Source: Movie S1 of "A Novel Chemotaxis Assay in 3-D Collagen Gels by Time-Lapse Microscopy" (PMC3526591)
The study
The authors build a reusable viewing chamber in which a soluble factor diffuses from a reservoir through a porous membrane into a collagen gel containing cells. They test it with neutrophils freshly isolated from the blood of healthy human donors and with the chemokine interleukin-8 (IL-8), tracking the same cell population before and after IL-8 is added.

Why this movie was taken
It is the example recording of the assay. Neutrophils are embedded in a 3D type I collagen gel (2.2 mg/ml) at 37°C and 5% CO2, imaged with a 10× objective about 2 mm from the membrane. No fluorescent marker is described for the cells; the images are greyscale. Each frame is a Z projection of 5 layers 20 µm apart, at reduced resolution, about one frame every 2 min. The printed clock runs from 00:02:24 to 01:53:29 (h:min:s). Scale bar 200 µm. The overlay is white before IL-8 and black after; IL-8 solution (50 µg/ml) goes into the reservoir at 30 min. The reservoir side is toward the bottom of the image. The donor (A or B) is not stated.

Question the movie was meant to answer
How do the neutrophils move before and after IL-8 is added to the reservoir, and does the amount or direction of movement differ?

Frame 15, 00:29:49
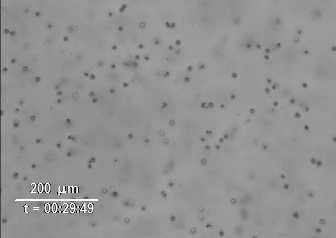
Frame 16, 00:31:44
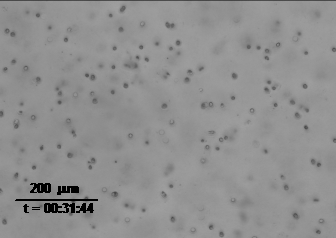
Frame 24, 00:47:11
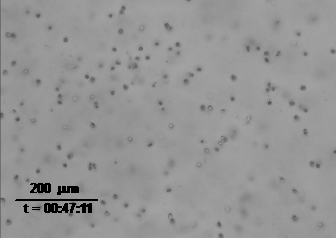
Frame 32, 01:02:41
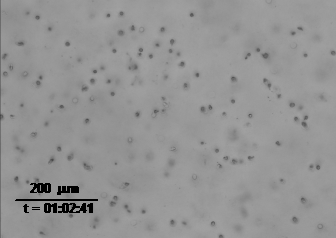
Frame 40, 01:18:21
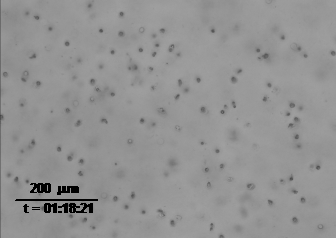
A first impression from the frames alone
Two different neutrophils follow nearly the same crooked route about 20 min apart. Seen: from about 00:33 to 00:49 (frames 17-25) one crawling cell curves under one stationary neutrophil, touches a second, then leaves obliquely toward the reservoir. The next traveller, a cell that had been quiet until about 00:41, first steps toward the reservoir. It then backs off roughly 20-25 µm away from the reservoir (about 00:49-00:55), although most travelling cells are moving reservoirward at that time. From about 00:59 to 01:18 (frames 30-40) it takes much the same path: under the first still cell, onto the second, then out on the same oblique side. By eye, several waypoints coincide to within about one cell diameter, and the exit side is used again by later cells (frames 40-46 and 51-54). Inference: the first cell may have opened or aligned a channel in the collagen, left membrane trails or attractant, or both cells used an existing low-resistance path. A path memory that competes with IL-8 would help explain the loose, detoured steering. Chance, a shared attraction to the still cells, or different depths within the 100 µm projection could also produce it.

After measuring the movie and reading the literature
Two neutrophils briefly share a route, by chance
Two white blood cells crossed the same 45-60 micrometre stretch of gel about 23 minutes apart and then parted around opposite sides of a motionless cell, and overlaps this long are about as common in this movie as when the cell paths are moved to random nearby positions.

Neutrophils in this collagen gel crawl towards an IL-8 reservoir, but loosely. The first reader noticed that one cell seemed to retrace another's crooked route past two motionless neighbours and wondered whether cells leave a usable path.

What cannot be tested comes first: the movie is a depth projection, and fibres and membranes are not imaged, so a channel, trail or attractant has no direct evidence here.

What is seen is one pair of cells. After correcting gel drift, cell 1 curves under the first still cell and reaches the second at frame 23. Cell 2 rests until frame 22, steps towards the reservoir, then backs off 29 um while 28 of 36 moving cells go the other way. From frame 30 to 34 it runs 4-10 um from cell 1's line, in the same order, about 23 min later. The shared stretch is 45 um by automatic tracking and 62 um by hand.

The match ends at the second still cell. Cell 1 passes on the left and below, then turns back lower left. Cell 2 climbs over the top, descends the right side and leaves lower right. Only 5 of 11 waypoints match, and the later cells on that exit side arrived from the right or from above.

Among 128 motile tracks, 9 pairs share more than 15 px (37 um); moving every track randomly by 10-30 px gives 7.8 (p 0.34). At the focal lag, one run as long as the focal one is observed and 1.1 is expected. Other tolerances and lags agree. Moving cells do not gather at still cells, though that test is biased by how still cells were removed.

Against this reading, the local match is unusual: transplanted track pieces equal it in 8 of 402 cases by automatic tracking and 2 of 402 by hand. With about 150 opportunities, of order one is expected (inference). Observed counts are mostly slightly above chance, not significantly, and both cells have similar focus. Planted followers were reliably detected only with about 10-15 pairs, so rare following is not excluded.

The source paper reports population motility and argues against global contact guidance; its text and Figures 1-8 and S1 do not analyse path sharing. The nearest known result is path clearing by pioneer neutrophils at a liquid interface (PMC12140350). Nothing new is shown here.

Verdict: a true but partial overlap, best explained by chance among many biased wandering paths.

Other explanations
1. Pre-existing low-resistance path (pores, local fibre alignment) used by both cells. For: neutrophils follow paths of least resistance between fibres (review PMC9038224). Against: typical gel shown is a fine mesh without obvious alignment (Fig 1C; not this field), no significant excess of sharing, divergence after 45-60 um. About 8%; untested directly.
2. Track opened, or trail or attractant left, by cell 1. For: same order, about 23 min later; cell 2 backs off and then enters the route. Against: no excess at the focal lag (1 focal-sized run v 1.1 expected) nor at minimum lags of 5 or 10 frames; cell 2 exits the other way. Fibres and membranes not imaged. About 4%.
3. Shared attraction to the still cells. Tested: positions of moving cells within 6 px of the 69 still sites are 5.5% observed v 11.8% (sd 1.8) for shifted tracks, so no attraction seen. The deficit is biased downward, because detections within 2 px of still sites were removed before tracking; it is not evidence of avoidance. About 3%.
4. Different depths in the projection (20 um steps). Focus is alike for both moving and both still cells, but is a coarse proxy. A third, pale cell (core -20) crosses the same XY area at frames 27-30, so cells of different focus do overlap in XY here. Compatible with chance; untestable further.
5. Artefact: gel shift, tracking swap, repeated frames. Drift corrected, both cells visible throughout, shift precedes the shared stretch. Rejected.

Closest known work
Nearest: PMC12140350 (opened at passages): pioneer neutrophils deform a liquid interface in channels and trailing cells migrate faster. Same: an earlier neutrophil eases a later one's passage. Differs: engineered interface, not a 3D collagen gel; deformation is measured. 
- PMC8257581 (opened at passages): cells on 1D/2D patterns leave long-lived footprints that determine their future path. Differs: micropatterned 1D/2D surfaces, not neutrophils in a 3D gel.
- PMC7806483 (opened at passages): neutrophil-derived trails attract monocytes and are said to guide following immune cells. Differs: fibronectin-coated chamber; followers are monocytes or T cells.
- PMC9038224 (opened at passages): review; neutrophils follow paths of least resistance, not predetermined paths, and LTB4 relays draw cells after pioneers.
- PMC9232129 (opened at passages): 3D label-free tracking of thousands of neutrophils in collagen with IL-8; passages read show no path-overlap analysis.
Left as new: nothing demonstrated by this movie.

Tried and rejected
A first automatic tracker merged movers with still cells and lost cell 1; I removed static sites and re-linked. Whole-image registration was unreliable in frames 1-15, so I used the median shift of matched cells. Focus contrast was too coarse to separate the two cells in depth. Reverse-order comparison (12 v 29) is unsuitable as a null, because the shared downward bias alone probably favours same-order overlap (inference). The still-cell proximity test is biased against near positions by the static-site removal, so it can only say that no attraction was seen.

